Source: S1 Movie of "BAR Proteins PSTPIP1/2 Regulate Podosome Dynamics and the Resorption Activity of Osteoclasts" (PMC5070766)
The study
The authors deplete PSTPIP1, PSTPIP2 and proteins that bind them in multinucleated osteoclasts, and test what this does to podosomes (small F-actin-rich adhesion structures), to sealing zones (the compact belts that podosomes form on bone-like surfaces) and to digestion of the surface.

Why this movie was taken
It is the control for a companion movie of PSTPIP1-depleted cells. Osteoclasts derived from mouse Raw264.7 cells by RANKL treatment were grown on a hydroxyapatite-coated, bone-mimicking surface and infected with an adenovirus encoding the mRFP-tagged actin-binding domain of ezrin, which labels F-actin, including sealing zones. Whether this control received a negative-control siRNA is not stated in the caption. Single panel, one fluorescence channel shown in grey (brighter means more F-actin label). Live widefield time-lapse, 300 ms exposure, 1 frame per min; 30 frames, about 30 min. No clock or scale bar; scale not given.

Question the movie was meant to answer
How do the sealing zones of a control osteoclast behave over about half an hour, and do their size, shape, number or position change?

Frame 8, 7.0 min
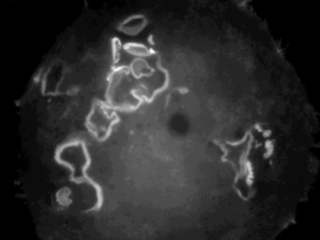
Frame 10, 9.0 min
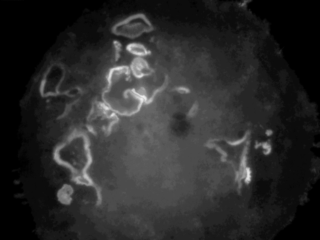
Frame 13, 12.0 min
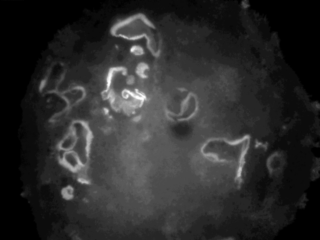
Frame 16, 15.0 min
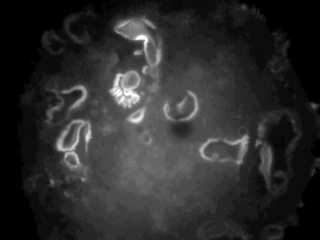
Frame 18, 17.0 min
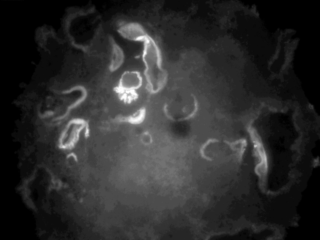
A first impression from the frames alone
The same patch-to-open-ring sequence seems to run twice at one site. Seen: a small actin patch sits beside the spot at about 6-9 min, and an open ring appears there at 10 min and dissolves by about 18 min. A patch returns at nearly the same place at about 18-22 min, spreads at 23 min, and an arch of similar size stands there from 24 min. Neither ring closes, and both gaps face the spot. The notes recorded the two rings but not that a patch came before each. Inference: a fixed nucleation site fires, clears, recovers for several minutes and fires again. The site could be mineral relief, an earlier pit or an organelle. It is unknown whether the spot blocks closure.

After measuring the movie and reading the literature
One actin ring footprint is used twice
At one site in one control bone-digesting cell, an actin ring forms beside a dark round spot, fades to near background, and minutes later a second, differently opened ring follows much of the same circular outline; what brings it back there is unknown.

An osteoclast seals off a patch of bone with an actin ring. At one site in this one control cell, such a ring appears in two episodes. Its cause cannot be tested here: there is no image of the coat, no organelle label and no longer recording.

What is seen. Beside a round label-poor spot a northern actin patch appears at 6-7 min. A separate eastern seed follows at 8-9 min and, with a south-western limb, becomes an open ring; the patch stays put and fades. So the reported patch-to-ring sequence is wrong for cycle 1. By 19-22 min the ring is near background, although faint eastern actin remains. A northern patch about 3 um from the first then extends into a north-western limb, and an eastern limb starts again at the earlier seed position. Seven of seven fits to ring 2 and five of seven to ring 1 give a circle of radius 15-16 px with centres within 1-2 px; the other two took a smaller inner loop. Outer eastern edges agree within about 1 px, but ring 2's brightest line often lies on an inner limb. The gaps do not both face the spot: ring 1 opens north-west and its base lies on the spot's upper rim.

Does it repeat? In 1 of 4 other movies, control S11, a ring between two dark bodies closes, dims for about three minutes and rebuilds with nearly the same centre, having first reappeared some 8 px away. I saw no clear case in S6, S8 or S2. In S1, same-place overlap rises from 1.11 at 15 min to 1.41 at 23 min, but the site itself shows no such rebound. The on-off-on count is lowest in S1 of five movies, and a mean-subtracted correlation, a biased test, fell below its null. I did not count rings that vanished and were never retraced, which the claim needs.

Interpretation (inferred). A lasting local cue is my favoured reading at 45%, over chance re-entry (30%), incomplete disappearance (20%) and a refractory pacemaker (5%).

Print. Fig 1D shows stages of the events, while Figs 1F, 3E and 4D plot only diameters; no retrieved passage mentions site re-use. The nearest paper opened, PMC3230604, shows that narrow non-adhesive barriers arrest sealing zones. What may remain new is re-formation on much of one outline, but the topography papers it cites were not read. I call it a new case of a known kind, on a very small count.

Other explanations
1) Chance re-entry into a crowded, actin-rich region, ~30%. For: n=2, dense activity, displaced N patches, S1 on-off-on ratio lowest of 5 movies. Against: outer-edge and circle match. 
2) Incomplete disappearance: a faint residue or out-of-focus ring is re-lit, ~20%. For: faint E component persists in frames 20-23, S11 never fully clears. Against: W limb falls below local background, new opening, neighbours stay sharp. 
3) Fixed refractory pacemaker that fires, clears and recovers, ~5%. For: E seed position. Against: several seeds, N patch not the parent of ring 1, one interval only. 
The spot as a block to closure: not supported in cycle 1, since the base of ring 1 lies on its upper rim, whose top edge moves from y=113 to 123 while the bottom hardly moves; untested in cycle 2. The spot may be a nucleus or vacuole (label-free round holes in Fig 3A); unproven.

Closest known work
Nearest opened: PMC3230604 (keyword passages). Same: local substrate cues set the outline; zones expand 1-3 um/min, stop at ~1 um non-adhesive barriers, and micro-topography is cited as affecting them. Left as new: loss and later re-formation on much of one outline, at one site here. PMC5979552 (review, keyword passages): ring develops from an actin patch on apatite-collagen and dentin; most crescents on bone come from rings. Differs: no repeat at a site in the passages read. PMC10202956 (abstract only): oscillating podosomes and cluster waves in other immune cells; smaller scale. PMC3827903 (abstract only; keyword read returned no matches): crescent rings attach to existing trail walls. Geblinger 2010/2011 topography papers: seen only as references, unread, and could contain the same result.

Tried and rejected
Rejected: patch as parent of ring 1; both gaps facing the spot; closure blocked by the spot in cycle 1; one cell-wide period that includes this site (no site rebound at 22-24 min). Mean-subtracted lag correlation: came out below its null, judged biased. On-off-on count: does not single out S1. Annulus-masked overlap: biased to zero shift, redone with the late image unmasked. First S11 ROI missed the ring centre, redone. No hidden disc evident in the averaged images of the empty periods, though a small dark spot near (178,100) persists inside the circle.

